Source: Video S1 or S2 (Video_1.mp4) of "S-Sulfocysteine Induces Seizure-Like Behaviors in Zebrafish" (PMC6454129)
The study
The authors add S-sulfocysteine (SSC), a glutamate-like compound that accumulates in people lacking sulfite oxidase activity, to the medium of wild-type (AB) zebrafish larvae and examine motor behaviour and cell death.

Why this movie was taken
To check whether lateral-line sensory hair cells play a part in any response to SSC. Larvae at 3 days post fertilization had these cells ablated (400 µM neomycin, 1 h; checked by DASPEI staining). Five larvae per well were given 10 min to habituate, then received either 2 mM SSC or an equal volume of plain medium (30% Danieau). Which one is shown is unsure: the supplied caption says plain-medium control (S2), but the file number suggests SSC (S1). Single greyscale view of one well through a stereo microscope, with no fluorescent marker. The well is probably the stamped agarose type, 16 mm across. The methods give smartphone recording at 30 frames per s for 9 min; this file's time scale is not stated, and many frames are repeats. No clock or scale bar.

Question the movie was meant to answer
How do larvae without lateral-line hair cells move under the condition filmed?

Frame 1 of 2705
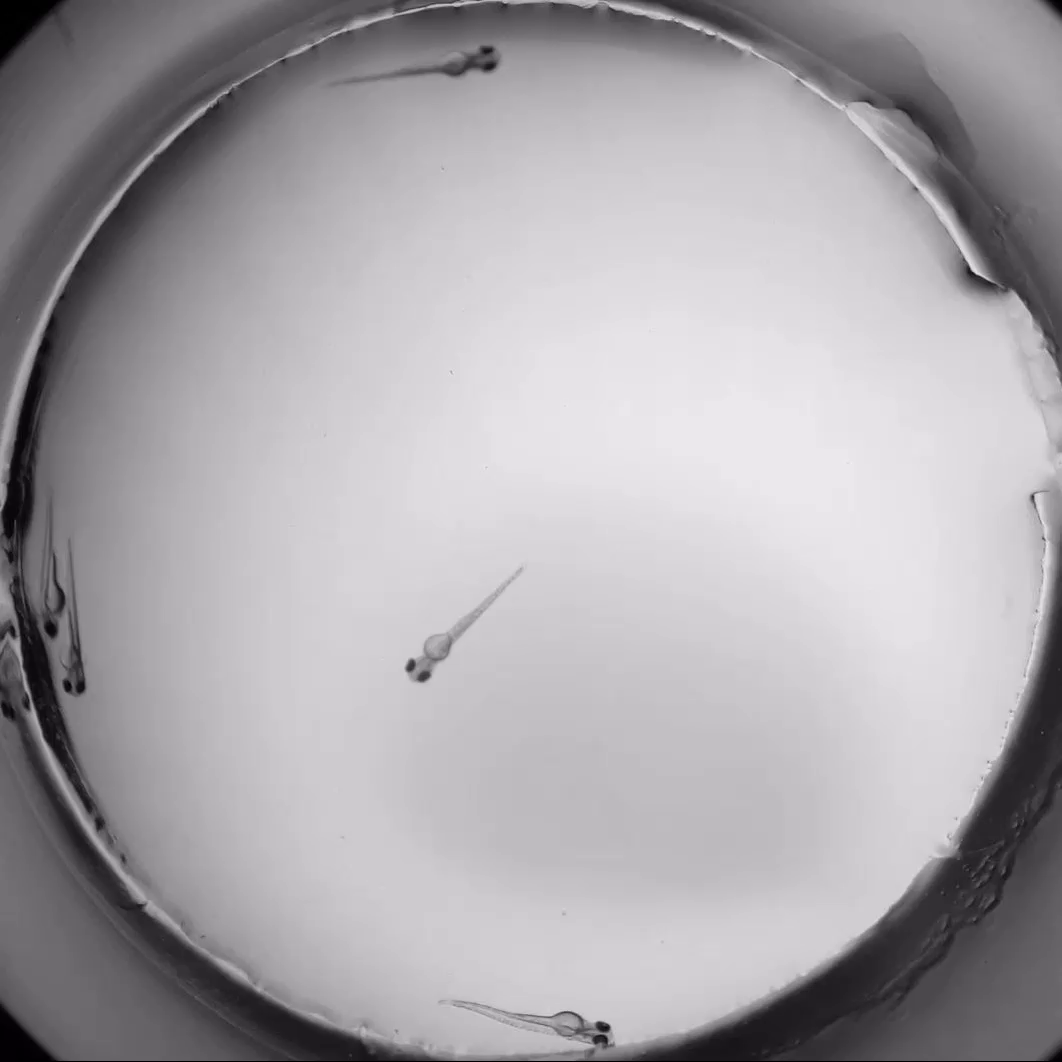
Five 3-day-old larvae form a working sensorimotor system here. Their dark eyes, yolk and slender muscular tails are visible, but at this age the swim bladder is usually not yet inflated. In other work, larvae at 2 to 3 days swim in infrequent but long bursts of up to a few seconds, and only by 4 to 5 days in frequent short bouts (PMC7029186), so long rests are expected. In zebrafish generally, trigeminal and Rohon-Beard neurons sense touch, while the inner ear and lateral line report motion and water flow. Reticulospinal neurons, including the Mauthner cells, then drive spinal circuits that contract the trunk muscle on alternating sides. Much of this excitation is glutamatergic, so a glutamate-like compound such as SSC could act at several levels.

Neomycin enters lateral-line hair cells largely through their mechanotransduction channels and kills them, generally sparing the inner ear when given in the bath. At 3 days some immature hair cells resist a dose and begin to gain function 6 to 12 h later (PMC8625531), so ablation need not be complete. If SSC needed these cells to provoke movement, ablated larvae should stay quiet in it; if it acts elsewhere, they should still respond. In plain medium, they would show the baseline.

For now the larvae show no strong tail bend: one lies in the open centre, and four lie along the wall, two of them close together. Their nearly straight trunks suit rest or gliding and give no sign of convulsive bending, but a single frame cannot show whether they are swimming. Neither the ablation nor the treatment can be read from it.

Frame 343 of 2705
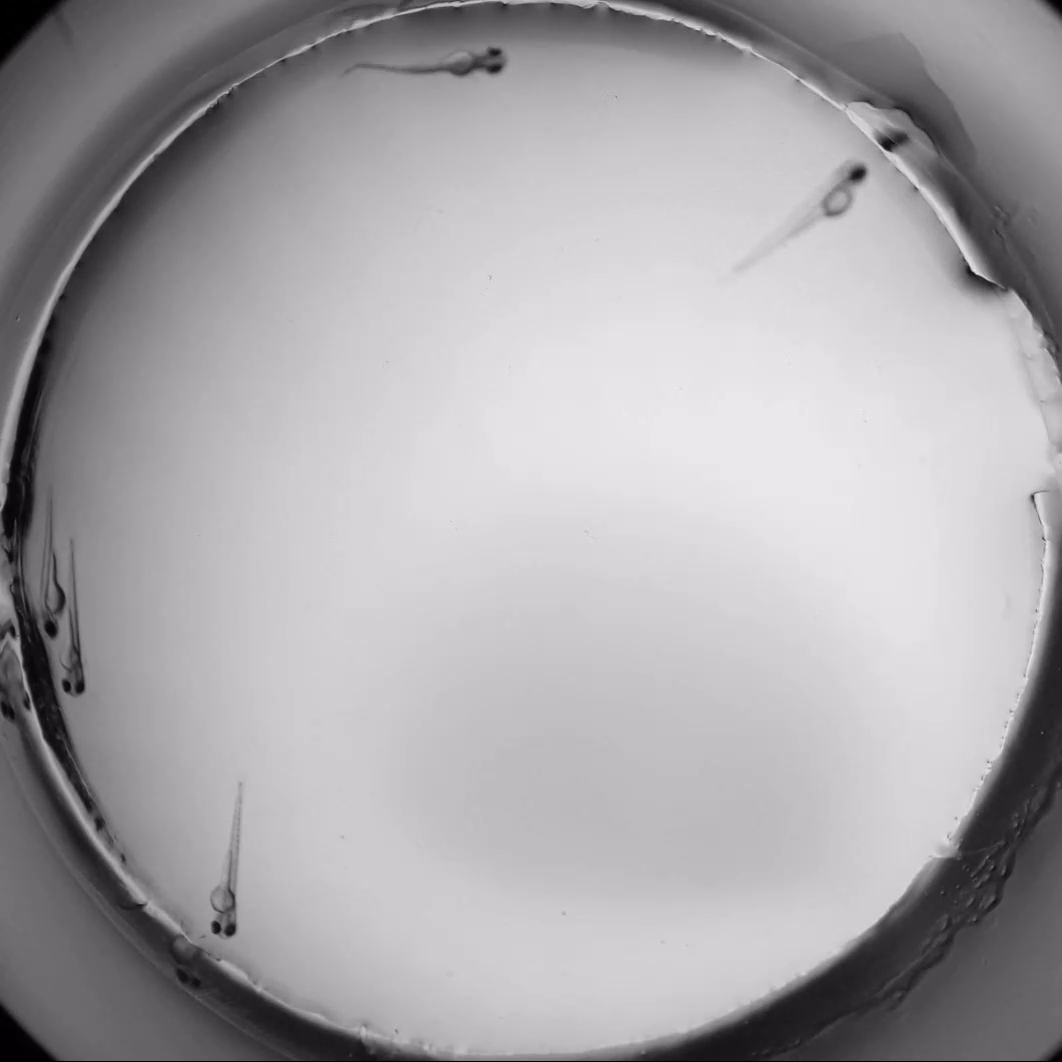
One larva's locomotor circuits produce a long, vigorous swim, and its touch sets a second larva moving. After a slow start along the rim it accelerates to about one and a half body lengths between successive images, with its trunk strongly curved, and follows the wall round half the well. It meets a neighbour head to head, and that larva only flexes its tail. The swimmer then turns into open water and runs into the central larva, which has not moved until now. In the image of contact both are sharply bent. The central larva then swims off in the direction it was facing, stops head-on to the wall and stays there, while the swimmer turns the other way and crosses to the far side. The timing makes touch, sensed by trigeminal or Rohon-Beard neurons, the likely trigger; a wake is possible.

The swimmer then slows, creeps along the rim and pivots until it faces the wall. It ends showing only one eye, so it is probably rolled partly onto its side; an uninflated swim bladder and immature balance could explain this, as could disturbed motor control. The neighbour by the rim keeps flexing its tail in place, and the paired larvae do not visibly move.

One long swim in one animal fits the burst swimming described at this age. If the ablation worked, lateral-line hair cells are not required for swimming or for this response to contact. Without sustained coiling, the activity does not separate SSC from plain medium.

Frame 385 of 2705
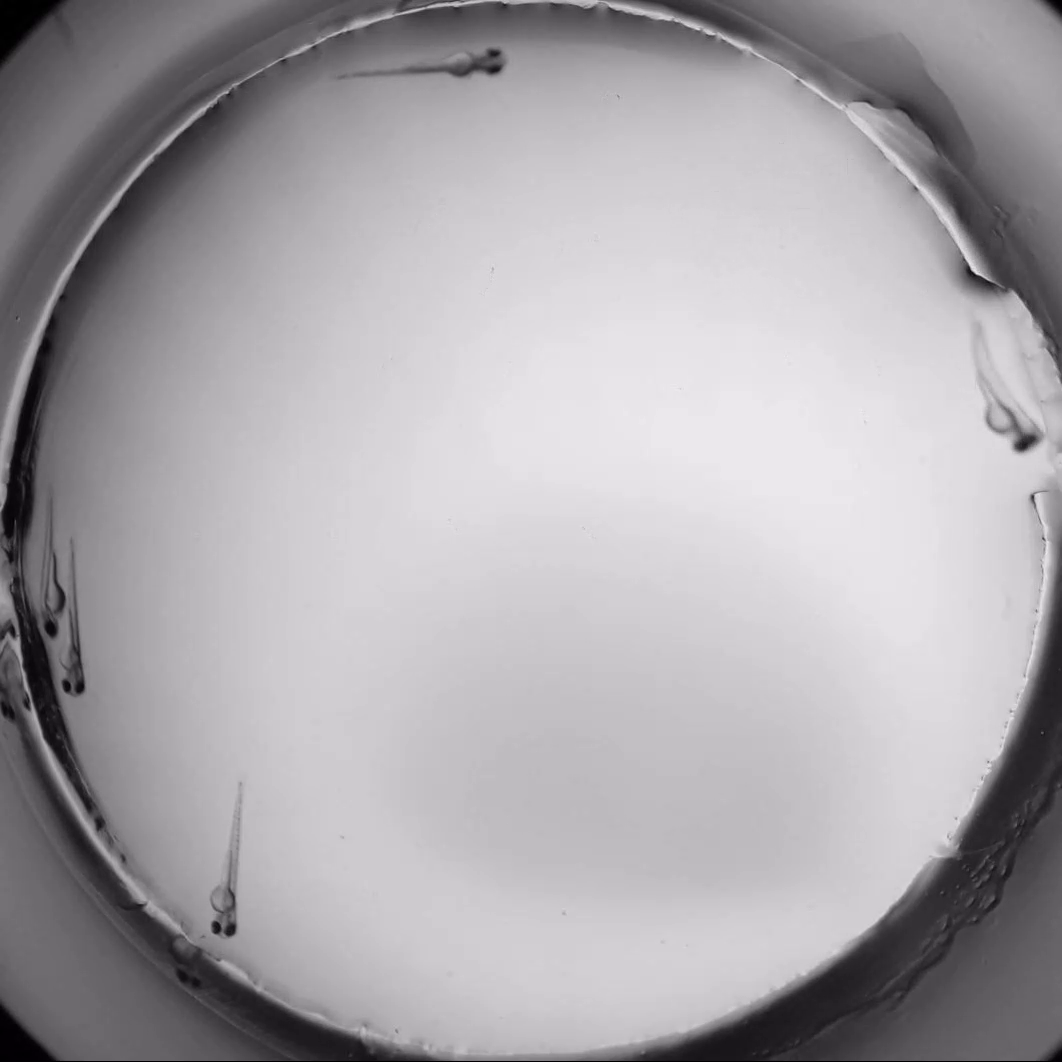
The active larva turns away from the wall and follows it, so its brain and spinal cord can still steer. From facing the rim, it swings its head through about 100 degrees, at first with little forward travel, then moves along the edge with a gently curved tail. The turn is spread over many successive images rather than being a sharp C-bend escape, though the uncertain time scale limits that reading. If ablation worked, lateral-line hair cells are not needed for this manoeuvre; touch or vision probably guides it.

This larva shows one eye during the turn, then briefly two, so it seems to roll partly upright and tilt again, suggesting unsteady posture rather than a fixed tilt.

The larva resting further along the rim bends its tail tip first to one side, then the other, then straightens without advancing. Its spinal circuits are active, but the thrust is too weak or is resisted by contact. The other three stay still, so there is no group-wide response.

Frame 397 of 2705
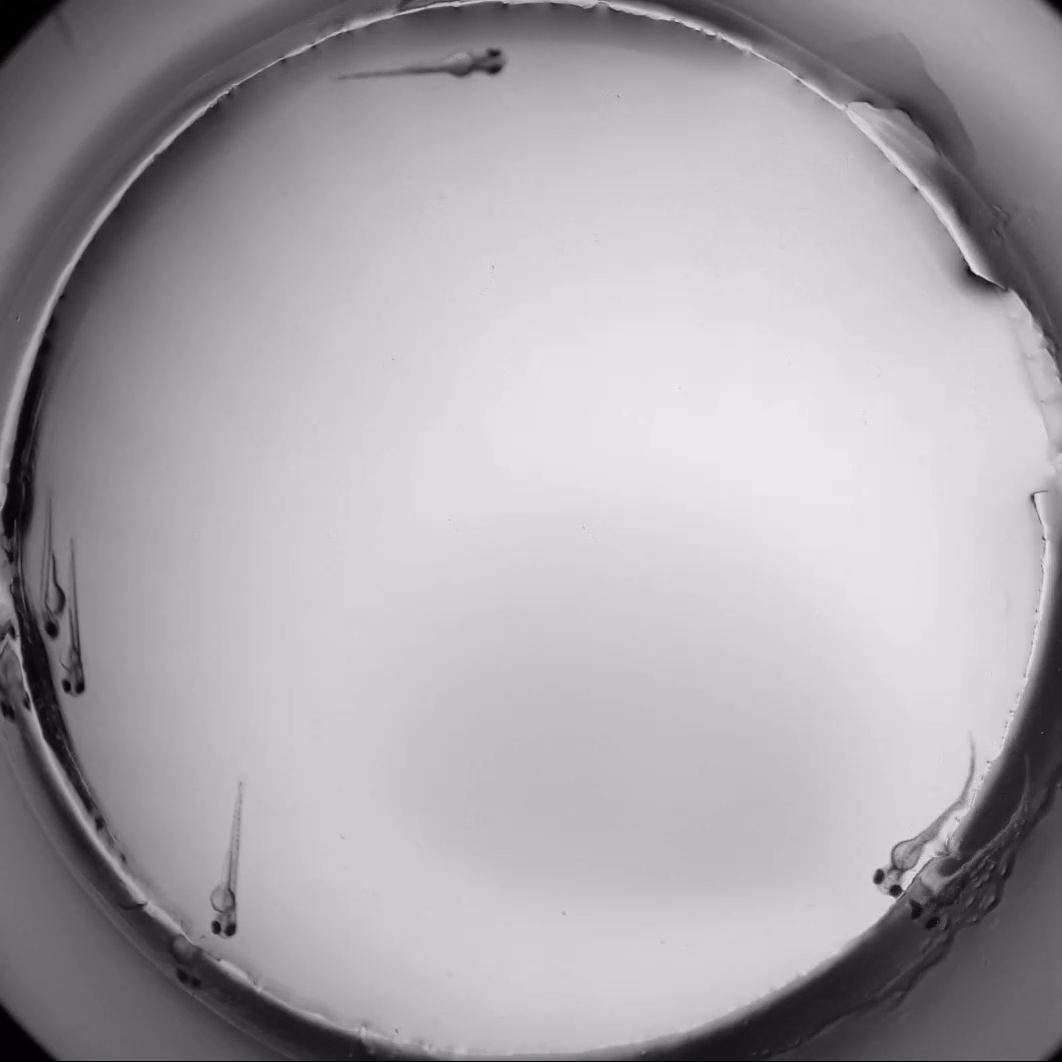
The active larva swims on along the rim and steers as it goes, so its motor circuits are now producing propulsive strokes rather than a slow pivot. It first covers almost two body lengths between successive images and bends sharply at the wall: its head swings into open water, so the trunk muscle on that side is probably contracting strongly. The trunk then largely straightens and the larva advances a little under one body length along the wall, its tail still gently curved. It is slowing, but nothing here shows that the bout has ended.

Wall contact, sensed by trigeminal or Rohon-Beard neurons, may have triggered the turn. The bend is sharp enough for an escape, but a large routine turn is equally possible at this image spacing, and the larva has bent as strongly before while simply travelling. The larva now shows both eyes, so its tilt is again not fixed. The second outline in the rim is its reflection, not another larva.

The other four stay at rest, so for now the activity belongs to one animal and does not identify the treatment.

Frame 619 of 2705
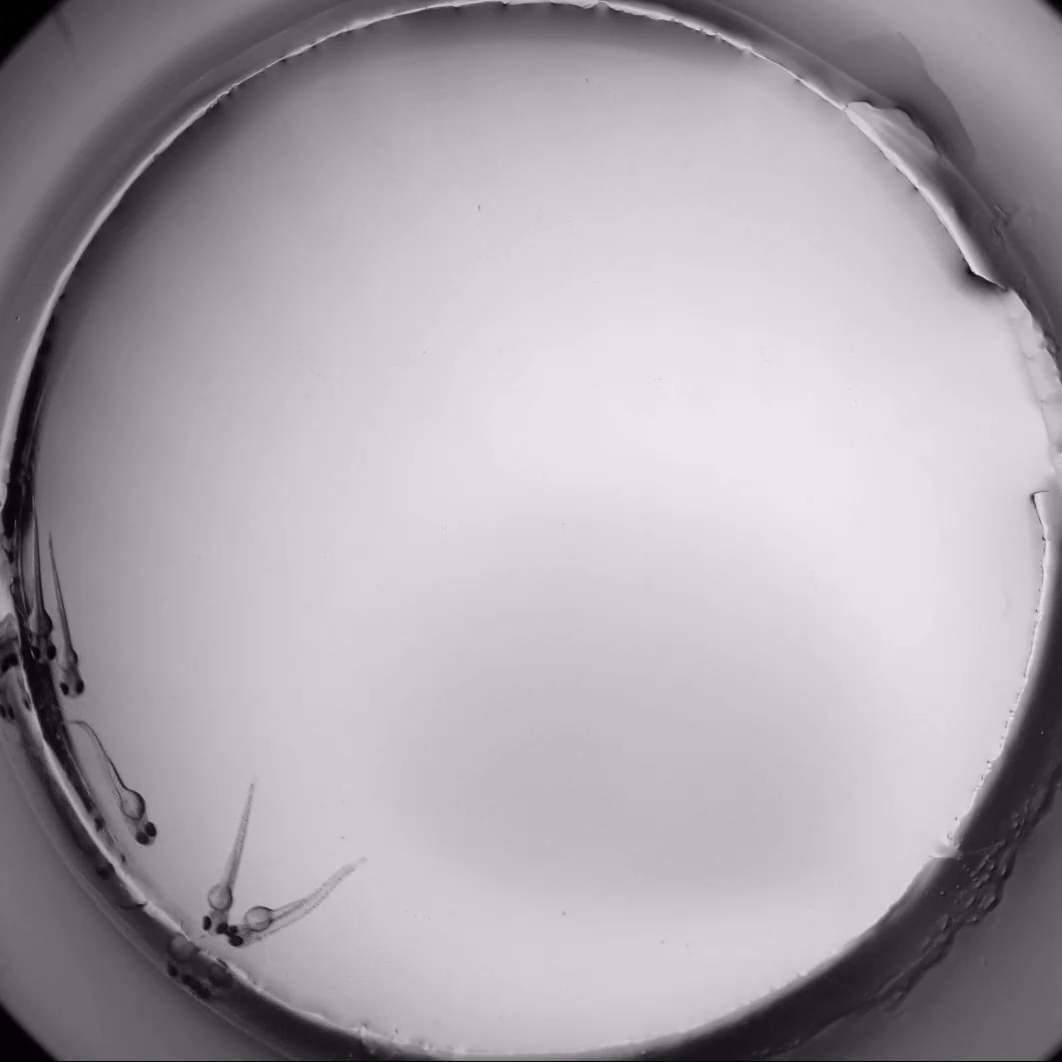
Swimming now starts in a larva that had so far only flexed its tail in place. The active larva soon reaches the neighbour at the rim and settles almost head to head with it. The neighbour's head shifts and its body rotates slightly, probably from a passive push or a small motor response. It then holds position, so this contact evokes no visible escape.

The larva across the well repeats tail flexes in place, then pivots through roughly 45 degrees to face the wall, and in a later image has gone. It reappears more than three body lengths away, with its head behind the resting pair, and in the next image a larva with a curved tail lies beyond the pair. It may have swum past them, but the closest-to-wall larva now shows two eyes instead of one, so it may have pushed that larva out and taken its place. No neighbour was near when it left, so this swim was probably spontaneous. The earlier stationary flexes need not mean weak thrust; they were probably subthreshold or uncoordinated spinal bursts.

The first larva also pivots, rolling onto its side and swinging its tail off the wall into open water. Vision, touch or spontaneous drive could trigger these movements, which remain compatible with either treatment.

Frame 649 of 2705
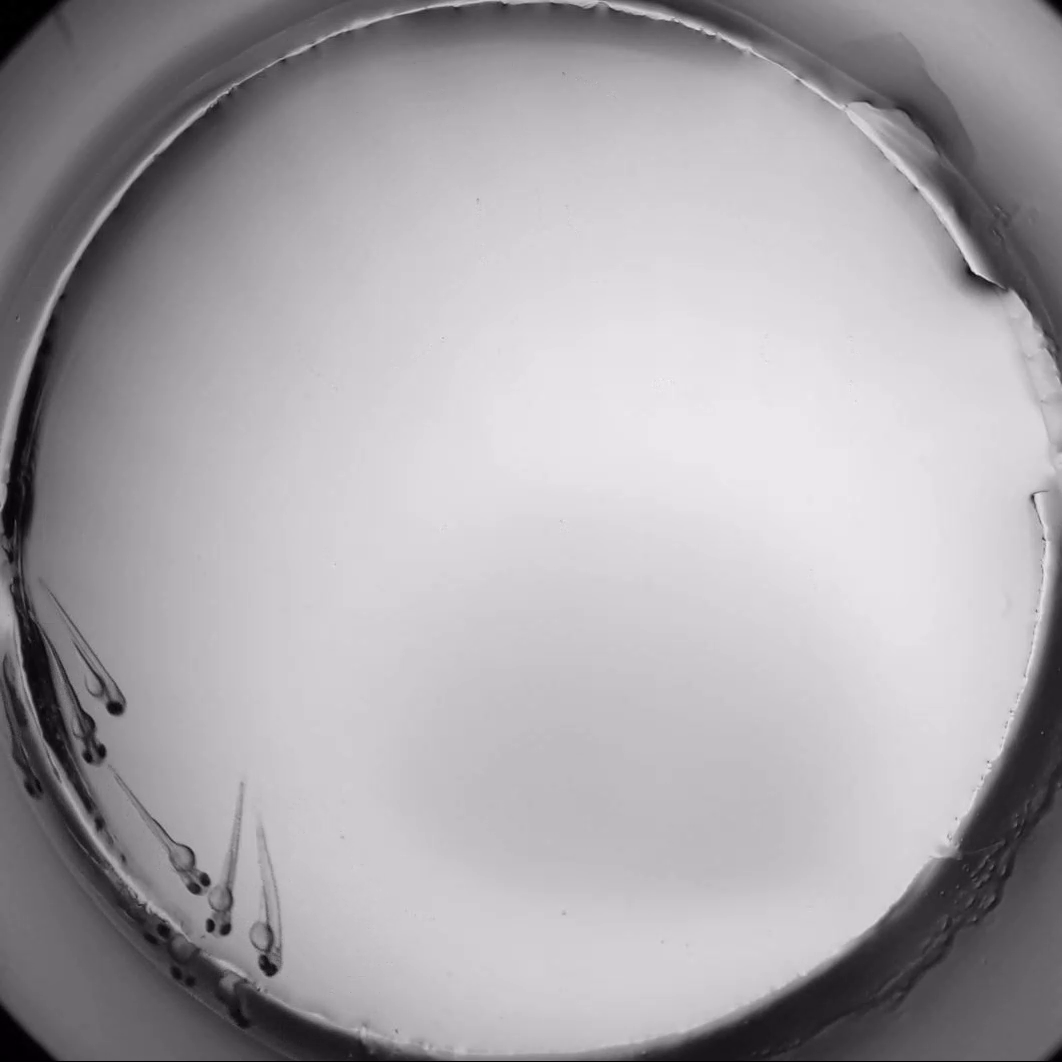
The larvae's motor circuits now produce two kinds of movement: short displacements in three larvae and a slower turn in the active one. The curved-tailed larva straightens its trunk and advances early to the neighbour, then holds still, a compact bout that probably ends on contact. The active larva pivots stepwise through more than 45 degrees, its head leaving the neighbour's and its tail swinging nearly parallel. It makes no sharp bend, so weak tail strokes or passive rotation could both contribute. It ends showing one eye, so its posture is again tilted.

Late on, the pair by the wall shifts along the rim almost together, and one rolls to show a single eye. Touch, a passive push or a shared stimulus could link them, which weakens my view that bouts stay separate. If ablation worked, this does not require lateral-line flow sensing. The neighbour barely moves. Clustering at one stretch of rim need not mean shoaling, which normally develops later, and convulsive bending is absent.

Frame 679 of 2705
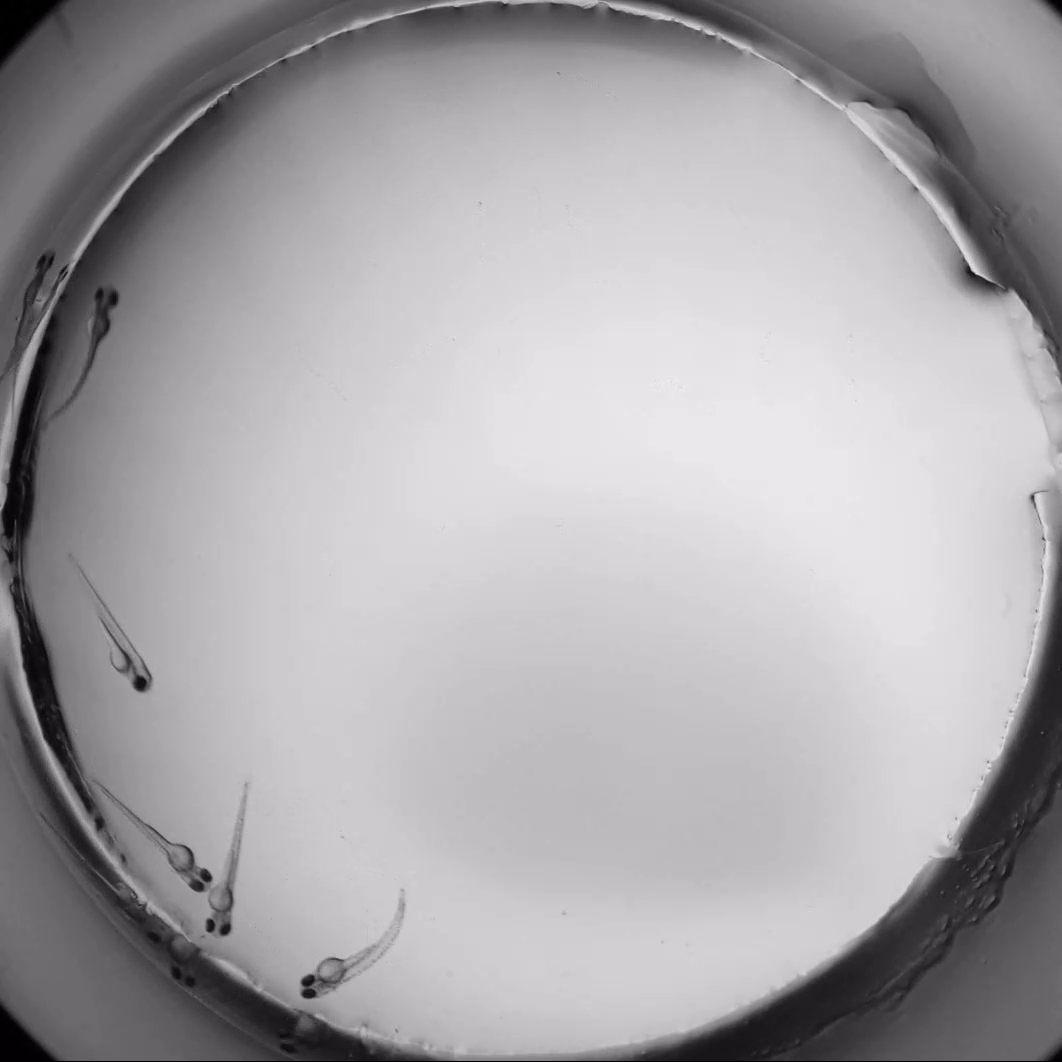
One wall larva now makes a near-reversal of heading followed by a fast swim, the sharpest turn yet. After holding still for most of the interval, it turns almost head to tail between two successive images. By the next, it is well along the rim, upright with a curved tail, more than a body length from its start, about as fast as the active larva's earlier swims. A Mauthner-type escape could produce this, but the initial C-bend was not captured, so a large spontaneous turn remains possible. If ablation worked, such fast manoeuvres do not require lateral-line hair cells; touch from its partner may have triggered this one.

The partner is displaced slightly into open water at that moment but stays on its side, and the nearby larva's tail shifts while its head barely moves. Both were probably pushed by contact or wake.

The active larva meanwhile shifts along the rim and rolls upright, bending its tail progressively as its head swings back toward its neighbours. This is weak, poorly propulsive turning, not sustained coiling, and does not identify the treatment.

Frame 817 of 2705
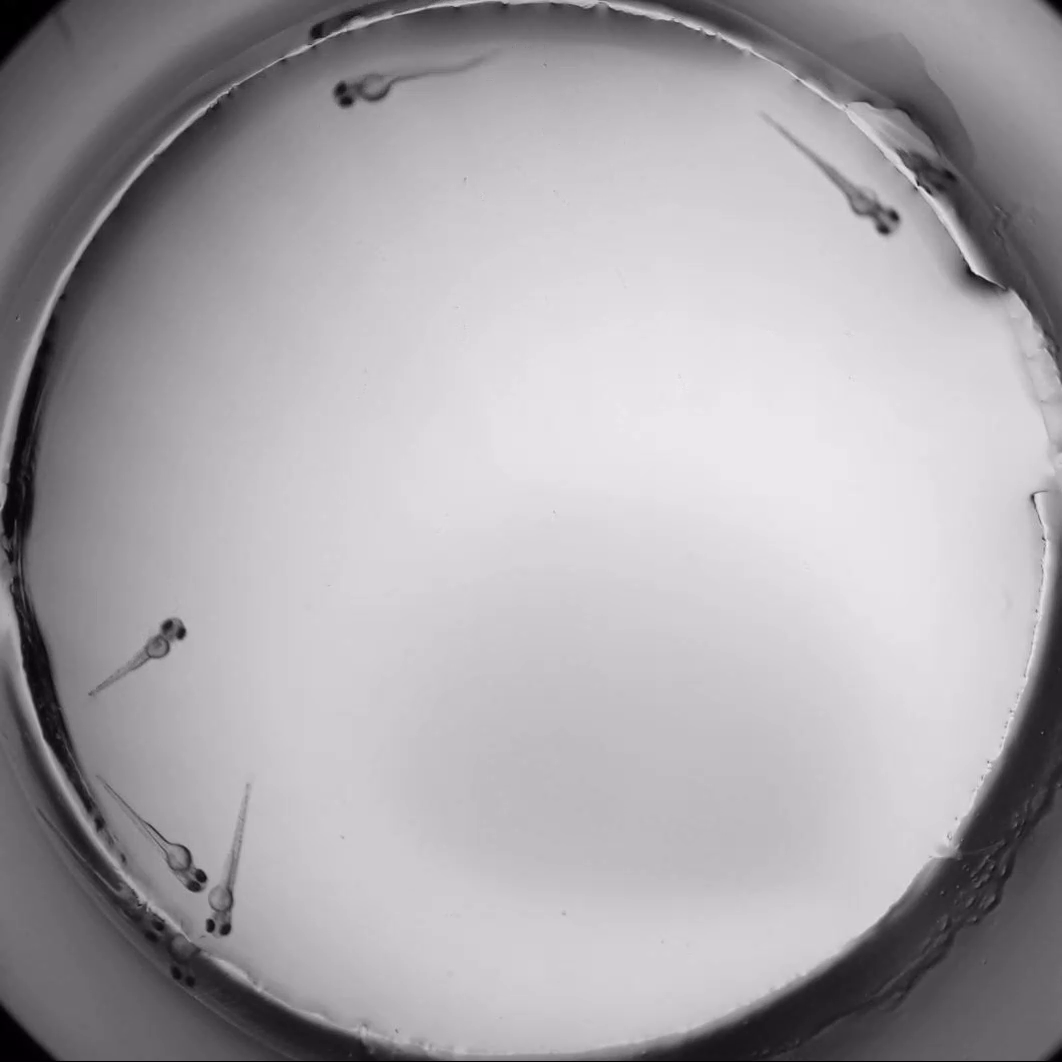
Contact appears to recruit a fast swim in one larva but not in others. The active larva bends in beside the resting pair and crosses their bodies without moving them. It follows the wall past the side-lying larva, which also stays still, and draws alongside the earlier fast swimmer. That larva has been motionless for many images; as the active one arrives its tail swings, and by the next image one larva is about four body lengths away, the longest displacement yet. It stops on the far side. The one left behind drifts forward from the active larva's last position, so the resting larva probably left. Contact or wake is therefore a likelier trigger than spontaneous drive. If ablation worked, touch must carry that signal.

The larva left behind then follows part of the way along the rim, flexes its tail with little advance, turns stepwise through the wall-facing position and heads back. Its brainstem and spinal circuits keep restarting weak bouts.

The side-lying larva remains quiet until late, long after the close pass, then turns roughly a right angle with a strong tail bend and shows both eyes. Inner-ear balance reflexes probably helped it right itself, and no neighbour was near to prompt it. If ablation worked, neither long swims nor righting needs lateral-line hair cells. Without convulsions or group synchrony, either treatment fits.

